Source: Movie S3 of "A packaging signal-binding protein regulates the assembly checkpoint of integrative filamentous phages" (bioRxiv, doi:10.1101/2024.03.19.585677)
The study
The authors work on ϕLf-UK, a filamentous phage that infects the plant-pathogenic bacterium Xanthomonas campestris (host strain Xcc-TcR). They study a phage-encoded protein, PSB15, and test how the phage packaging-signal DNA and the host protein thioredoxin (TrxA) relate to its behaviour.

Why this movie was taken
It belongs to a set of live recordings (Movies S1-S7) comparing GFP-PSB15 under different conditions. Movies S2 and S3 are cited together for two: the PSB15 mutant A63D, and host bacteria carrying the TrxA mutation G93D. From the order in the text, this is probably the TrxA G93D host, but the caption does not say. Bacteria were infected with phage carrying GFP-PSB15 for 30 min, embedded in agarose and imaged by TIRF microscopy, which sees only about 100 nm from the coverslip. The grey signal is presumably GFP-PSB15. The inner membrane was stained with FM4-64 and its margin marked in the snapshots. The green strip at the right edge is not explained. One frame per second; the clock runs from 00:01 to 01:40 (min:s). No scale bar is visible.

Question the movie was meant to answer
Where does GFP-PSB15 signal appear in this condition, and how does it change over time?

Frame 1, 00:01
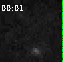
A filamentous phage such as ϕLf-UK leaves its host without lysis. In the well-studied *E. coli* relatives, circular single-stranded DNA coated by a phage binding protein is brought, packaging-signal hairpin first, to an assembly machine in the inner membrane, which swaps that coat for capsid protein as the virion is extruded. Thioredoxin (TrxA) is a host factor for this step in those phages, where its redox chemistry is dispensable. PSB15 is probably an adaptor in the equivalent process in *Xanthomonas*, bringing packaging-signal DNA to the membrane, with TrxA perhaps governing its hold or release. The recording probes this by following GFP-PSB15 near the cell surface with one partner altered, probably TrxA (G93D) but possibly PSB15 itself (A63D).

About 30 min after infection began, GFP-PSB15 is already concentrated in one faint, compact focus, with the rest of the field close to background. Because TIRF reaches only about 100 nm, this pool lies at or just beneath the cell envelope; protein deeper in the cytoplasm would go largely unseen. The focus probably holds several molecules, though their number is unknown. Without the membrane stain or an outline here, its position within the cell, polar or lateral, cannot be assigned, and one frame cannot show whether it is anchored or passing through.

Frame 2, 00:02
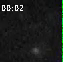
GFP-PSB15 stays gathered in the same focus one second later, at the same place and with no brightness change beyond the flicker between frames, and no second pool appears elsewhere near the surface.

Even this short persistence is informative. In other bacteria, free GFP-sized proteins diffuse at several square micrometres per second, fast enough to spread across a cell in well under a second. The PSB15 molecules here are therefore probably held together in something slower, such as a complex on the inner membrane, a bulky assembly with phage DNA, or a protein cluster resting close to the envelope. Individual molecules could still be exchanging within a steady focus. This weakens the idea of a pool passing rapidly through the TIRF layer, but one second is too short to separate stable anchoring from slow drift or a brief dwell before release, so any effect of the mutation cannot yet be judged.

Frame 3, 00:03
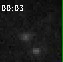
A second GFP-PSB15 pool has entered the layer near the cell surface within one second, while the first stays in place at similar or slightly higher brightness. The newcomer lies a short distance away, where there was only background before. It is fainter and more spread out around a small peak, though compression blurs its true shape.

Its sudden appearance probably reflects PSB15 already made deeper in the cell coming within TIRF range, perhaps as a complex with phage DNA docking at the membrane. New synthesis is unlikely to build such a pool in one second, and the first focus shows no loss that would suggest it split. Rapid clustering of dispersed molecules, or GFP recovering from a dark state, remains possible. If the pool is mobile, movement during the exposure could explain its spread.

Surface access is therefore not limited to one site, but without an outline the two pools could belong to one cell or to neighbours. Whether the second is retained will be more telling than its arrival.

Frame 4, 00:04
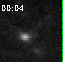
The second GFP-PSB15 pool builds up sharply near the surface while the first weakens. The newcomer, diffuse a second ago, is now a well-defined focus almost three times brighter at its peak and the strongest signal so far. The original focus has lost roughly a third of its signal but is still recognisable at its old site.

The gain fits a PSB15 complex, perhaps carrying phage DNA, completing its approach to the membrane. TIRF illumination falls off steeply with depth, so a move of about 100 nm could produce much of this rise without new molecules, though recruitment could add to it. In the first pool some PSB15 may be detaching or sinking inward; bleaching or blinking could also dim it, so how firmly it is anchored stays open.

The opposite changes suggest exchange between sites, but no signal bridges them and the gain is several times the loss, so direct transfer alone cannot account for it. If both lie in one cell, slight tilting could also raise one and dim the other.

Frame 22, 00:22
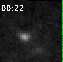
GFP-PSB15 is being retained at the second site. About 18 s after it brightened, this pool is still a compact focus in essentially the same place near the cell surface. Its signal has fluctuated by only about a tenth, with its highest values around 00:18, so there is no evidence yet of release or bleaching. A freely diffusing complex would probably have wandered or left the TIRF layer by now, so the arrival looks more like capture, perhaps by the inner membrane or an assembly site there. A large PSB15-DNA cluster confined by crowded cytoplasm could look similar, and individual molecules could still be exchanging within it.

Other pools behave differently. The first persists at its old site but sank almost to background around 00:18–00:21 before partly returning, so some PSB15 probably stays there, fewer molecules or slightly deeper. Another, cut off by the edge of the field and possibly in a neighbouring cell, appeared at 00:15, was strongest around 00:17 and was gone by 00:21: a surface visit of about six seconds, unless it simply moved out of view. Long retention at the main site could mean that the mutation hinders release, but normal docking could do the same; only the unmutated comparison can tell.

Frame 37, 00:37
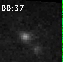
GFP-PSB15 remains captured at the brighter site, now about 33 s after it brightened, but the pool there is not closed to its surroundings. At 00:24–00:26 the main focus dimmed by about a fifth while a small satellite appeared against its flank, on the side away from the weaker pool. The focus then became elongated, and by 00:31 it was compact and back at its earlier brightness. A PSB15 complex may have left and rejoined the site, or a second one may have arrived; a complex moving in depth beside it would look similar. Today's slightly lower brightness is within flicker.

The weaker pool behaves as a looser, mobile population. It now lies slightly nearer the main focus, and at 00:33–00:34 it stretched toward that focus as a faint tail, thinned, then gathered again within about two seconds. This probably reflects complexes, perhaps with DNA, moving along or in and out of the near-membrane layer without being held firmly. The tail makes a shared cell more plausible. It does not show transfer, since the main focus gained nothing visible then and overlapping blur could link them. Docking seems to differ between sites, but the mutation's part in it remains untested here.

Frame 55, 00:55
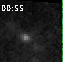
GFP-PSB15 is still held at the main site about 51 s after it brightened, so this is long-lived retention near the envelope, but the held pool has begun to shrink. From about 00:40 it ran somewhat below its early level, fell to less than half of it by 00:52, and has recovered to about two thirds in the last three seconds. That rebound argues against bleaching or steady release as the only cause. It fits small depth changes, molecular exchange or GFP blinking around a pool that stays captured, probably by an inner-membrane site or a bulky PSB15-DNA assembly.

PSB15 also reached the surface on the opposite side of the main focus: a faint third pool appeared there at about 00:40, was clearest at 00:44, then thinned to a streak and haze. The weaker pool on the original side held as a patch through 00:49, then spread and nearly vanished by 00:54, leaving a haze in the same neighbourhood. Its repeated return there suggests complexes that are confined or weakly tethered rather than wandering freely, though with so little signal, blinking of a few molecules could look similar. The main focus shows no lasting gain as either side pool fades, so transfer between them remains unsupported.

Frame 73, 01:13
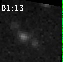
GFP-PSB15 is still retained at the main site about 69 s after it brightened, after a second deep dip: the focus lost nearly half its signal in one second at 00:56, recovered by 01:03, and has since held a little under 60% of its early level. So a partial loss is again reversible, and the retained pool looks smaller or slightly deeper than before rather than steadily draining.

It shares the near-membrane layer with two weaker pools, one on either side. The original-side pool was almost lost around 00:58–01:00, gathered again, and moved toward the main focus. At 01:06–01:07 it was at its closest, joined to the main focus by a bridge of signal and nearly as bright, before weakening to the patch seen now. The main focus neither lost nor gained clearly then, so this is a close approach of a PSB15 complex, perhaps along the envelope, rather than demonstrated transfer. The opposite pool has been present through nearly all of this interval. PSB15 therefore reaches the surface at several places, yet one holds it best.

The rough line of pools could follow one cell's long axis, but without an outline neighbouring cells remain possible. The tilting image border suggests realignment, so small displacements of the whole group cannot be read as PSB15 movement. A partial signal at that border cannot be assigned.

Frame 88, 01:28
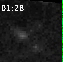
GFP-PSB15 is still retained at the main site about 84 s after it brightened, but the pool there has weakened, with one striking interruption. From 01:15 the focus declined to roughly 40% of its early signal. At 01:21 it nearly doubled within a second, stayed bright for 01:21–01:22, and fell back at 01:23; it has been dim ever since. The opposite-side pool did not brighten with it, so a shared illumination or focus change is unlikely. Probably a complex moved briefly closer to the surface at this site, or a second one visited and left; blinking remains possible.

In its dim state the focus extends toward one flank as a continuous shoulder where a separate patch stood before, and its centre lies nearer that flank. During the brief burst the centre returned toward its old position. The apparent shift may therefore mean that the shoulder contributes more when the main complex dims, rather than that the complex crept along the envelope.

The pool on the other side flickers and, since about 01:17, has lain about a third farther from the main focus. Image realignment would not alter that spacing, so PSB15 has probably moved. Bleaching or release may contribute to the slow loss, but neither explains the burst, and no complete departure is seen.

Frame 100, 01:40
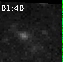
GFP-PSB15 is still held at the main site about 96 s after it brightened, and the pool there has partly recovered. The focus brightened by almost half in a single second at 01:29 and became compact; since then it has flickered, dropping close to its 01:28 level at 01:38 and rising again now. On average it holds about half of its early signal. So the weakening I described at 01:28 was partly reversible, and bleaching or release alone cannot explain it. Small depth changes, blinking or exchange with PSB15 nearby remain possible.

The shoulder drew apart into a separate patch by 01:32–01:34 and has since thinned to a faint haze beside the focus, which makes it look more like a loosely confined pool than a lasting connection. The opposite pool, a weak patch until a second ago, is now spreading out. A very faint patch off the line of pools appears in the last two seconds. If real, it could be a brief surface visit or lie in a neighbouring cell.

Over the recording, PSB15 therefore shows one long-lived capture site near the envelope, with weaker pools that form and disperse around it. That fits impaired release, but this recording alone cannot exclude normal docking.

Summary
In *E. coli* filamentous phages, coated single-stranded DNA is brought packaging-signal first to an inner-membrane machine that extrudes virions without lysis, helped by thioredoxin in a way that does not need its redox chemistry (PMC5408679, PMC9228878). PSB15 is probably an adaptor for the equivalent step in *Xanthomonas*; here one partner is altered, probably TrxA (G93D).

GFP-PSB15 began in one faint near-surface focus (00:01). A second pool appeared at 00:03 and became a bright focus by 00:04, as if a preassembled complex had docked. That site kept PSB15 until the end, about 96 s, far longer than free diffusion would allow. Weaker pools gathered and dispersed nearby, one from the start and one on the opposite side from about 00:40; the first came closest to the main focus, bridged to it, at 01:06–01:07.

Followed as it shifted, the main focus stayed near its early brightness until about 00:36, then fell in steps with reversals: dips at 00:52 and 00:56 with recovery by 01:03, a low at 01:18–01:28 broken by a two-second burst at 01:21–01:22, and a partial return from 01:29. It ended at about half its early signal. Bleaching may contribute, but cannot produce the rebounds.

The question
GFP-PSB15 appears mainly in one long-lived focus within about 100 nm of the coverslip, with weaker, changing pools around it. Frames 00:03 and 00:04 show the arrival, 00:37 and 01:13 retention, and 01:40 a dimmer but still compact focus with diffuse neighbours. No complete or lasting release of the main pool is seen. Companion recordings make this hold look unusual. In Movie S1, probably the unmutated case although its label was not available, bright foci last only about 5–7 s and then vanish; in S4, S5 and S6, whose conditions I do not know, the main focus disappears or drops sharply after roughly 10–25 s. Movie S2, cited with this one, also holds its focus to the end of its 94 s. This supports prolonged retention in the S2–S3 pair, but with one field per condition and uncertain labels it does not prove that the mutation causes it. Nor does the movie show whether the focus is on the inner membrane, polar or lateral, or whether one cell holds every pool, because no outline is visible.

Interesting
1. PSB15 reached the main site within about two seconds (00:03–00:04) as the first pool weakened. A preassembled PSB15-DNA complex may have docked. I am moderately sure of rapid arrival, unsure of DNA cargo. Faster imaging with labelled phage DNA, and phage lacking the packaging signal, would test this.

2. The retained pool lost and regained signal abruptly, including a burst confined to 01:21–01:22. PSB15 molecules may exchange at a stable site, or the complex may move in depth. I have low confidence, since blinking also fits; the S2 focus lost only about a fifth over a similar time, so bleaching alone is a weak explanation if illumination matched. Photobleaching recovery, fixed-cell controls and a co-imaged membrane marker would separate these.

3. Weak pools recurred on either side of the main site, roughly in line, and a small satellite seemed to join it at 00:24–00:31. They may mark several surface sites along one cell that differ in how well they hold PSB15. Confidence is low without an outline. Simultaneous FM4-64 imaging and a labelled phage assembly protein would show whether they share a cell and match assembly sites.

